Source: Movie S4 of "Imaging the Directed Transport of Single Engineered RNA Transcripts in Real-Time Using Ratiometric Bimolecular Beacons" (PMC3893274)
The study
The authors deliver synthetic oligonucleotide probes (RBMBs) by microporation into living human fibrosarcoma HT1080 cells that stably express GFP RNA with 96 tandem repeats of the probe target in its 3′-untranslated region. They test whether single transcripts can be followed in real time. The probe's CF640R reporter dye is quenched until it binds target RNA; each discrete bright spot is taken as one transcript.

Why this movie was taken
It shows example transcripts used for the motion analysis. Three greyscale panels sit side by side, each a small cell region with a green arrow marking one transcript. Wide-field fluorescence, CF640R channel, 100× oil objective, 37°C, typically 1 to 2 h after seeding. Streaming was about 3.6 frames per second. The low-resolution clock starts at 00:00; its last reading looks like 55:32 or 33:32, and about 33 s (seconds:hundredths) fits the stated rate for 120 frames. Scale bar 5 µm.

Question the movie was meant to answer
How does each marked transcript move over time, and does the movement differ between panels?

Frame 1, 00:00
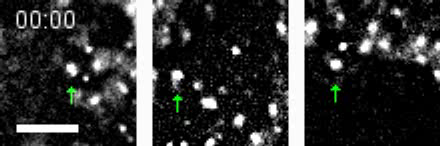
These HT1080 fibrosarcoma cells transcribe a GFP mRNA whose 3′-untranslated region carries 96 copies of the beacon's target. Hybridization separates CF640R from its quencher, so many beacons lighting up along one RNA should make it stand out as a spot. The mRNA travels as a ribonucleoprotein particle, packaged with proteins and possibly ribosomes. In other cells, such particles mostly diffuse through a crowded cytoplasm, may be confined by or tethered to cytoskeleton or membranes, and are sometimes carried along microtubules by motors. The experiment asks which of these behaviours individual transcripts show over about half a minute.

At the start, each region already contains many separate bright spots, so beacons have entered the cells and found target. The marked transcript in each panel can be told apart from its neighbours. The left one lies near a hazy cluster, the middle one among scattered particles, and the right one beside a signal-poor area that could be the nucleus or space outside the cell; no marker distinguishes these. Spots differ in brightness, probably through beacon occupancy, focal depth or overlapping RNAs, and the haze probably includes out-of-focus particles and incompletely quenched beacons. One frame cannot reveal whether any transcript is free, tethered or transported.

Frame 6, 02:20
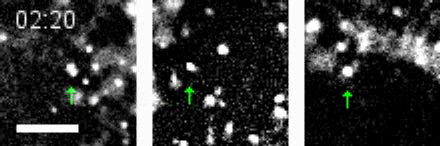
The three transcripts already behave differently. The left RNA particle stays within its own width for about 1.4 s, as expected if it is tethered or caged by local structure. The middle one travels roughly 1.3 µm, taking steps in much the same direction before pausing. The right one holds still at first, although the opening image is shown twice, so that wait is shorter than it looks. It then shifts about 1 µm away from the crowded region into the signal-poor area, each step smaller than the last. Its close neighbour hardly moves, and middle-panel neighbours do not share one shift, so whole-cell or stage drift is unlikely.

The right particle's first step peaks near 1.6 µm/s, which a microtubule motor can reach. Free diffusion at rates reported for mRNPs in other cells could also cover this distance, so so few steps cannot settle it. Beyond the right transcript, discrete spots merge into haze, probably as RNAs move in depth or blur during exposure; this is not evidence of RNA decay.

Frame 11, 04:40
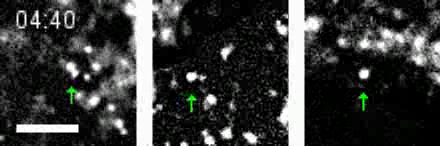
The right RNA particle now makes the clearest run so far. It covers about 1.35 µm in roughly 1.1 s in four nearly equal steps, about 1.2 µm/s, then stops abruptly. It has turned from leaving the crowded band to running along its edge, while its close neighbour stays put. Even steps in one direction followed by a sudden halt are hard to get from free diffusion, so motor-driven movement, probably along a microtubule, gains weight here. A carried vesicle holding the RNA or lit beacons is also possible. If a microtubule guides it, the signal-poor area beside the band probably includes cytoplasm.

The middle particle resumes moving after its pause, shifting about 0.8 µm in smaller steps of fairly steady direction before it stalls. This could be slower transport or a biased stretch of diffusion; a nearby particle wanders back and forth instead. The left particle still holds its place, strengthening the case for tethering or caging. Its spot has stretched into two lobes about 0.8 µm apart, so a second RNA is probably held right beside it.

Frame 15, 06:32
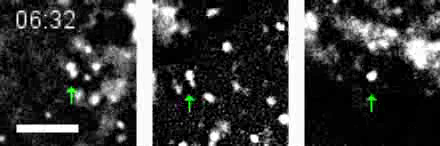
The right RNA particle starts moving again after its stop, this time more slowly. It waits for about one frame, then takes three similar steps along the edge of the crowded band. It covers roughly 0.6 µm, at about 0.7 µm/s while moving. A stop followed by renewed even steps fits a motor-driven complex that pauses and re-engages a microtubule, although three steps could still be a chance run of diffusion.

The middle particle drifts about 0.3 µm one way, then turns back and ends almost where it began. That weakens the case for sustained transport and favours local diffusion or weak confinement. Its round spot becomes elongated, then two-lobed, probably from movement during exposure or a second particle overlapping it.

The left particle still holds its place, as do several close neighbours, so the structure restraining it may be shared.

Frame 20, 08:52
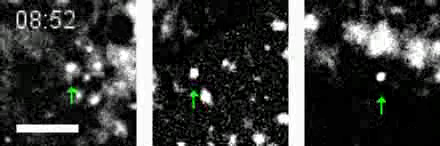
The right RNA particle is still travelling along the edge of the crowded band, with no full stop this time. It covers about 0.75 µm in 1.4 s, roughly 0.5 µm/s on average, with almost no sideways deviation. All five steps point the same way, but their size varies: it slows after the first, then picks up again. Persistence in one direction despite changing speed fits a motor complex on a microtubule, perhaps meeting obstacles or changing its number of engaged motors, better than free diffusion. The adjoining bright cluster changes shape without moving along with it, which argues against cell or stage drift.

The middle particle wanders about 0.6 µm sideways, then partly returns, again favouring diffusion or weak confinement. Its spot is compact once more, and a faint particle briefly appears separately beside it, supporting overlap as the cause of the earlier two-lobed shape. A neighbour blurs away, and a spot reappears nearby, probably from movement in depth or during exposure.

The left particle remains restrained. Its two-lobed spot closes up within about a second into one compact spot, probably because an RNA held beside it shifts against it and then leaves focus.

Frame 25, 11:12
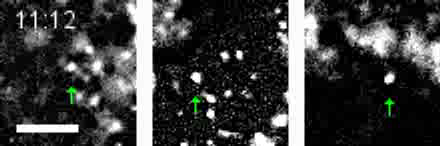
The right RNA particle is still travelling along the edge of the crowded band, then abruptly loses speed. It advances about 0.7 µm in 1.4 s, nearly all of it in three steps of about 0.2 µm, and creeps by under 0.1 µm in each of the last two. It has now gone roughly 3.4 µm along the band in about 5 s without a clear reversal, which still fits motor-driven transport along a microtubule better than free diffusion. The sudden drop could mean an obstacle, loss of engaged motors or the start of a pause. Its spot stretches obliquely to its path, so overlap with another particle or wobbling is more likely than forward motion blur.

The middle particle steps back, moves sideways, then creeps forward. Its path is about 1.2 µm, but it ends only 0.4 µm away, again favouring diffusion or weak confinement. Two neighbours separate from about 0.7 to 1.2 µm, as expected for independently moving RNAs.

The left particle remains restrained while surrounding haze fluctuates.

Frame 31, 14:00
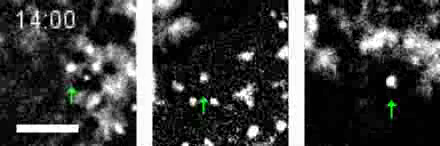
The right RNA particle has ended its run. It jiggles back and forth by about 0.2 µm over 1.7 s and ends only about 0.25 µm closer to the signal-poor area, so its earlier slowing did lead into a pause. It is probably held at an obstacle, or by motors that are bound but inactive. A complex released from its track into a crowded pocket would look the same.

The middle particle takes one step of about 0.4 µm, then creeps another 0.4 µm in small sideways steps while dimming. It drops out of view for one frame, and a compact spot reappears close to its last position. The RNA probably moved briefly out of focus, since loss of its bound beacons would not reverse so quickly, although a neighbour taking its place cannot be excluded. This leaves slow diffusion more likely than transport.

The left particle remains restrained. A small spot beside it sharpens and then stays put, probably another RNA held in the same region.

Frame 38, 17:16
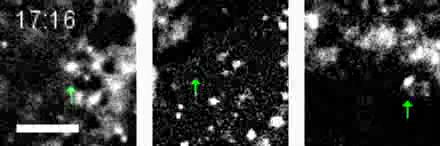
The right RNA particle has restarted after its pause. It holds still for one frame, then covers about 1.3 µm in 1.7 s, roughly 0.8 µm/s, along the edge of the crowded band. Every further displacement points the same way, with little sideways movement, though step sizes vary. Resuming such a run makes a motor complex paused on its track, or one that quickly re-engaged, more likely than lasting release into a pocket. Its spot ends stretched obliquely beside a hazy patch, so partial overlap with other RNAs is likely.

The middle particle jumps about 0.7 µm, nearly stops, then turns and moves about 1 µm over three frames while fading, and is undetectable in the last two. It probably left the focal plane, as RNAs elsewhere in the region stay bright, although loss of its beacons or RNA decay cannot be excluded yet. The changing direction again favours diffusion.

The left particle remains restrained. The small spot beside it dims only for a frame and is visible again at the end, so that RNA is probably still in place.

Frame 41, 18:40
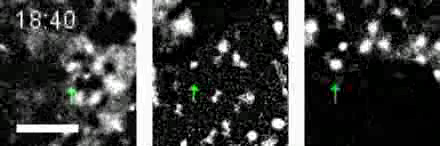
The right RNA particle continues its run for two more steps, covering about 0.6 µm at about 1 µm/s along the edge of the crowded band. The marked spot then appears 6 to 7 µm back along its path in a single frame, more than 20 µm/s, far faster than known microtubule motors. The surrounding haze simultaneously becomes separate spots, and a close neighbour sits beside the particle as at the start, so this clip has probably restarted and the RNA did not return. The completed pass amounts to about 6.5 µm net in roughly 11 s, with pauses but no sustained reversal, strongly favouring motor-driven transport along a microtubule.

The middle particle is missing for one more frame, then a compact spot appears and barely moves. Its return favours a focus excursion over RNA decay or beacon loss, although it could be a different RNA.

The left particle stays restrained among persistent neighbours.

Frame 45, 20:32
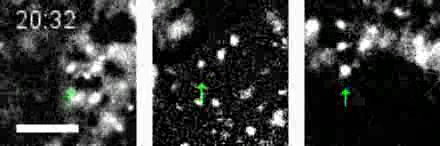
The right RNA particle waits, then leaves the crowded band in two nearly equal steps, about 0.8 µm in all. The wait fills about half a second, but one of its images is a repeat, so the true hold is shorter. Its close neighbour stays put while the spots beyond it merge into haze. This repeats the opening sequence, so the clip very probably did restart, and the movement is not independent evidence for a second transport run. The steps work out at about 1.5 µm/s, plausible for a microtubule motor.

The middle particle shifts about 0.5 µm sideways, dims until it is barely detectable, and reappears as a compact spot. Another fade and recovery favours excursions in depth over RNA decay or beacon loss, though a swap with a neighbour remains possible. Nearby RNAs wander independently, while one hazy particle keeps its place but changes sharpness, probably by moving in depth.

The left particle remains restrained.

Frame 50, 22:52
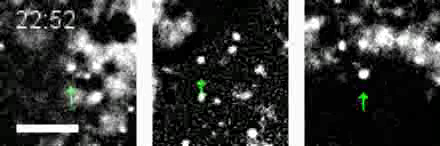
The right RNA particle is still travelling along the edge of the crowded band. It covers about 1.5 µm in 1.4 s, with a short first step followed by four larger ones in the same direction at about 1.1 to 1.4 µm/s. Its close neighbour stays put. This closely matches the early run at that speed, so it probably replays the same movement and adds no independent evidence for motors. The abrupt stop described earlier is not evident by the end of this interval.

The middle particle shifts slightly, dims until its spot is hard to separate from background for a frame or two, then sharpens again only about 0.4 µm from its start. Slow local diffusion with excursions in depth still fits best. Two nearby RNAs close from about 1.5 to 1.1 µm while a third barely moves, so the particles move independently.

The left particle shows no clear displacement and stays a distinct spot, although haze brightens around it; its neighbours persist.

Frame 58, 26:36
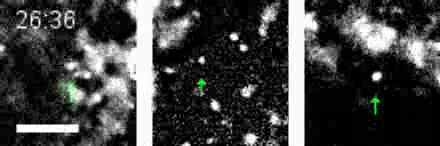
The right RNA particle pauses briefly, then resumes slower travel along the edge of the crowded band. It holds almost still for two frames, so the abrupt stop that seemed missing from this second pass is now seen. It then covers about 1 µm in 1.7 s, averaging 0.6 µm/s, in one direction, with four similar steps followed by two much smaller ones. This matches the slow run that followed the stop in the first pass, so it strengthens the replay reading and is not new evidence for motors. Spots in the adjoining cluster separate briefly and then merge into haze while the marked particle stays compact, probably as RNAs change depth and overlap.

The middle particle shifts by no more than 0.3 µm, fades, is lost for two frames and returns almost where it began. That fits slow local movement with small focus excursions better than RNA decay or beacon loss.

The left particle remains distinct and restrained after about 16 s.

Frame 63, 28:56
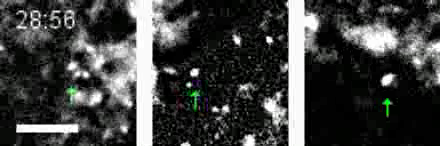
The right RNA particle continues its replayed run along the edge of the crowded band. It covers about 0.9 µm in 1.4 s, in fairly even steps of about 0.2 µm in one direction, and its spot ends stretched obliquely, much as in the first pass. Overlap with another particle or wobbling still explains that shape better than blur along the path, and this is not new evidence for motors. The cluster ahead dims and leaves a compact spot, probably as an RNA comes into focus.

The middle particle leaves its local area, ending about 1.2 µm from where it began. It moves sideways, is hard to follow for one frame, and reappears farther on beside a slowly drifting neighbour. Tight confinement now looks less likely, but the changing direction still suits diffusion, and a swap with another RNA is possible. A nearby elongated spot resolves into two, supporting overlap as a cause of such shapes.

The left particle remains restrained, as do its close neighbours.

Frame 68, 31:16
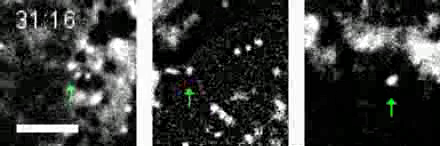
The right RNA particle has come to the end of its replayed run and is stalling. It creeps forward by only about 0.4 µm in 1.4 s, compared with about 0.9 µm over the previous interval. The first pass slowed into a pause at the same point, so this supports the replay reading and is not a second, independent pause. The particle stays compact while RNA haze in the crowded band fades in one area and brightens ahead of it, probably as other RNAs change depth and overlap. The pause is therefore the particle's own, whether from an obstacle or from motors bound but inactive.

The middle particle lingers, then shifts about 0.45 µm sideways toward an elongated neighbour that barely moves. A small spot beside it disappears early, probably by merging with it or leaving focus. Slow local diffusion still fits best. Farther off, RNAs rearrange into three separate spots, again moving independently.

The left particle remains distinct and restrained after about 19 s, which argues for lasting tethering or caging rather than a brief pause.

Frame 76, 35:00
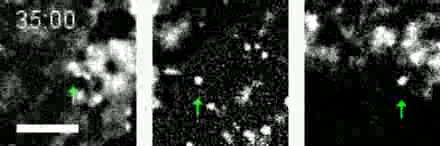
The right RNA particle finishes its replayed pause and restarts. It holds within about 0.2 µm for 1.1 s, then covers about 0.8 µm along the edge of the crowded band in another 1.1 s, in uneven forward steps. A stall and restart in the same direction repeat the first pass, so this is the same motor-like pause and adds no independent evidence. Haze in the adjoining band breaks into separate patches while the particle stays compact, probably as other RNAs change depth.

The middle particle lingers beside its elongated neighbour, creeping about 0.3 µm, then moves about 1 µm obliquely away within two frames and steps back slightly. The neighbour stays, so the two are not firmly joined. Weak binding could make it linger, but an RNA diffusing at this particle's usual rate would often dawdle this long by chance, so no trap is needed. A brief motor pull is possible but not required either.

The left particle remains restrained, shifting by no more than about 0.3 µm, though surrounding haze makes its position less certain by the end.

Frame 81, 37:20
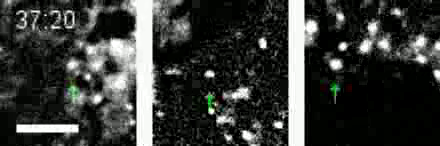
The right RNA particle completes its replayed run, covering about 1.1 µm along the edge of the crowded band in 1.1 s, in uneven steps that all point forward. Its spot then appears roughly 6.6 µm back beside the old neighbour, as haze becomes separate RNAs in the same frame. The previous jump came exactly 40 frames earlier, so this clip is almost certainly an 11 s sequence that loops; the RNA did not return. The evidence for motor transport remains one pass.

The middle particle holds still for one frame, then moves away from its elongated neighbour in irregular steps with a small backward shift, ending about 1 µm away while that neighbour stays put. Diffusion alone accounts for this, so it gives no sign that the two were bound.

The left particle blurs briefly and becomes distinct again in the same place after about 22 s, strengthening the case for lasting tethering or caging.

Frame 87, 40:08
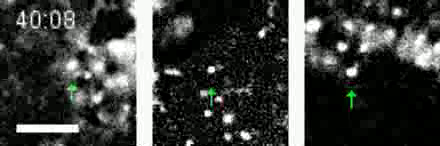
The right RNA particle begins a third showing of the same run. It holds beside its old neighbour for what looks like half a second, partly because one image is repeated. It then covers about 1.4 µm away from the crowded band in 1.1 s, with two larger steps of 0.4 to 0.5 µm followed by smaller ones. Wait, fast start and slower continuation all match the earlier loops, so this adds no independent evidence for motors. A faint spot holds its place while the marked particle draws alongside it, so overlap with another RNA could explain some of the stretched shapes.

The middle particle moves about 0.8 µm sideways, blurs and elongates, then turns back and ends compact only about 0.4 µm from its start. A small neighbour barely moves meanwhile, so this is the particle's own motion. A return without sustained direction favours local diffusion or weak confinement over transport, with the blur probably from motion or depth.

The left particle remains restrained after about 24 s.

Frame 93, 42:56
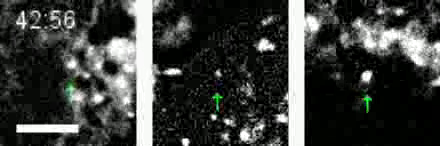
The right RNA particle repeats the brisk run, sudden stop and slow restart of the earlier loops. It takes three nearly equal steps along the edge of the crowded band, about 1.1 µm in 0.8 s, stays almost still for two frames, then creeps forward about 0.2 µm. This is the third showing, so it adds no evidence for motors. An RNA at the band's edge fades to a faint smudge while the marked particle stays bright, probably by leaving the focal plane.

The middle particle goes one way, turns back while shrinking and dimming, then turns again, covering roughly 2 µm of path but ending only about 0.6 µm from its start. Its elongated neighbour stays in place throughout. Two reversals in 1.7 s suit local diffusion with small depth changes better than directed transport.

The left particle remains restrained after about 26 s, as the RNAs around it become more distinct, again consistent with lasting tethering or caging.

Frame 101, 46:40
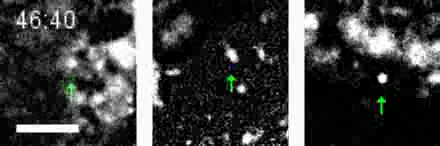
The right RNA particle continues its replayed slow run along the edge of the crowded band. It covers about 1.3 µm in 2.2 s, roughly 0.6 µm/s, in uneven steps that all point forward, as in the earlier loops, so it adds no evidence for motors. The adjoining RNA cluster briefly resolves into spots and then fuses, probably through depth changes and overlap, while the marked particle stays compact.

The middle particle turns away from its recent back-and-forth area and ends about 1.8 µm off. It becomes hard to identify early on, reappears bright about 1.2 µm away, holds still for about half a second, then fades and advances again, ending elongated. Its elongated neighbour stays put. A broadly consistent direction with a pause allows a short motor pull, but diffusion with brief trapping could also produce it, and a swap with another RNA during the early fade cannot be excluded.

The left particle remains restrained after about 28 s, dimming slightly without moving, which again supports lasting tethering or caging.

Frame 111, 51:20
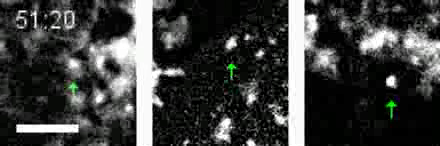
The right RNA particle finishes its replayed run and stalls, as in the earlier loops. It covers about 0.45 µm along the edge of the crowded band in the first 0.6 s, then creeps and jiggles forward by only about 0.3 µm over the next 2.2 s. This is the same pause shown a third time, so it adds no evidence about motors. RNA haze in the band separates into patches while the marked spot stays compact or briefly stretches obliquely.

The middle particle reverses by about 0.4 µm as it shrinks and dims, then curves sideways and advances in uneven steps. It brightens again and ends only about 0.9 µm from its start after a path of at least 2 µm. This turning weakens the case for a motor pull and favours diffusion with small depth changes. A compact neighbour blurs and becomes hard to follow, probably through depth changes too.

The left particle remains restrained after about 31 s, shifting by about 0.2 µm at most, again consistent with tethering or caging. The small RNA beside it fades away in place rather than moving off, so depth or bleaching of its beacons is likelier than escape.

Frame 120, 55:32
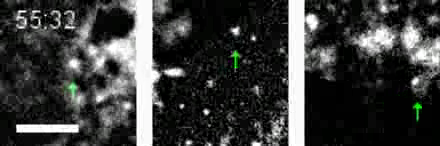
The right RNA particle leaves its pause and again completes the replayed run along the edge of the crowded band. It creeps about 0.6 µm in 1.1 s, then covers about 1.4 µm in the next 1.4 s, roughly 1 µm/s, always forward with almost no sideways movement. It ends beside a hazy patch that probably holds other RNAs. The evidence for motor transport therefore still rests on one 11 s pass, probably along a microtubule.

The middle particle fades for three frames, reappears compact about 1.1 µm away, then stays within roughly 0.4 µm apart from one more single-frame fade. Nearby RNAs dim during part of this, but they also dim while it stays bright, so its own movement in depth probably contributes. Recovery argues against beacon loss, though a swap of particles is possible. Over its whole track its spread grows in step with time, as simple diffusion predicts, with no sign of confinement.

The left particle remains restrained to the end, about 33 s, favouring lasting tethering or caging. The three transcripts thus show restrained, diffusing and probably motor-driven movement.

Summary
HT1080 cells transcribe a GFP mRNA with 96 beacon sites, so many bound, unquenched beacons probably light up each ribonucleoprotein particle. In earlier work with this probe, such spots were absent from cells whose GFP RNA lacked the repeats (PMC3753654). The printed clock reaches 55:32, about 33 s at the stated frame rate.

The left RNA stays within roughly 0.5 µm throughout, probably tethered or caged. A second spot beside it merges with it by about 08:00. The middle RNA wanders, reverses and repeatedly dims, ending about 6 µm from its start. Its dimming does not follow that of the RNAs around it, so much of it is probably its own movement in depth, and its identity is uncertain across the gaps.

The right RNA leaves a crowded band and runs along its edge, covering about 6.6 µm net just before 18:40 (about 11 s). Bursts reach 1–1.6 µm/s, with a pause near 14:00 and a restart by 17:16. Its clip then restarts at 18:40 and 37:20, so the later runs are replays. Elsewhere, single mRNAs and polysomes in directed motion travel at about 0.25–1.5 µm/s (PMC7921559, PMC12700784), some with pauses, and this persistent path probably reflects the same process.

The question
The movie answers the question clearly for how the movement differs, and only partly for its mechanism. The left transcript is restrained: its mean squared displacement nearly levels off at about 0.01 µm², and it holds its place at 00:00, 22:52 and 55:32. The middle one's grows in proportion to time, giving a diffusion coefficient of about 0.1 µm²/s, as for the slower β-actin mRNAs in other cells (PMC4764586). That is simple diffusion, without detectable confinement, and reversals at 06:32 and 42:56 agree. The right one moves persistently one way between 00:00 and 17:16. Its net displacement is about 90% of its path, far straighter than the same steps taken in random directions, so it probably uses motors. No microtubules, motors or inhibitors are shown, and one particle per behaviour cannot reveal how common each is.

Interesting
1. A reporter RNA with no stated localization signal makes a long run. It could recruit motors nonspecifically or ride on an organelle, as RNA granules do on lysosomes (PMC6890474), and the spot could even be beacons inside a vesicle. I am fairly confident of the directed movement, but not of the carrier. Test: image RNA with tubulin and endosome markers, add nocodazole, and confirm spots by single-molecule FISH.

2. The left RNA and close neighbours stay restrained together, each within about 0.4 µm, though one small neighbour fades in place after about 46:40. They lie beside dark areas that persist at 37:20 and 55:32. Whole-cell movies from the same study show many round, dark, vacuole-like compartments, so RNAs could be crowded between vacuoles or held on ER. In other cells, puromycin releases nearly static mRNAs attributed to ER anchoring (PMC12700784). Confidence is moderate for restraint and low for its cause. Test: add an ER marker, then release ribosomes with puromycin or disrupt actin.

3. The middle RNA lingers beside an elongated neighbour, then leaves (31:16–37:20). This could be transient docking at an RNA granule, but in simulated free diffusion at its measured rate, over a third of tracks linger as tightly, so chance is enough. Confidence in docking is very low. Test: label granules and compare many dwell times with simulated diffusion, using faster 3D tracking.

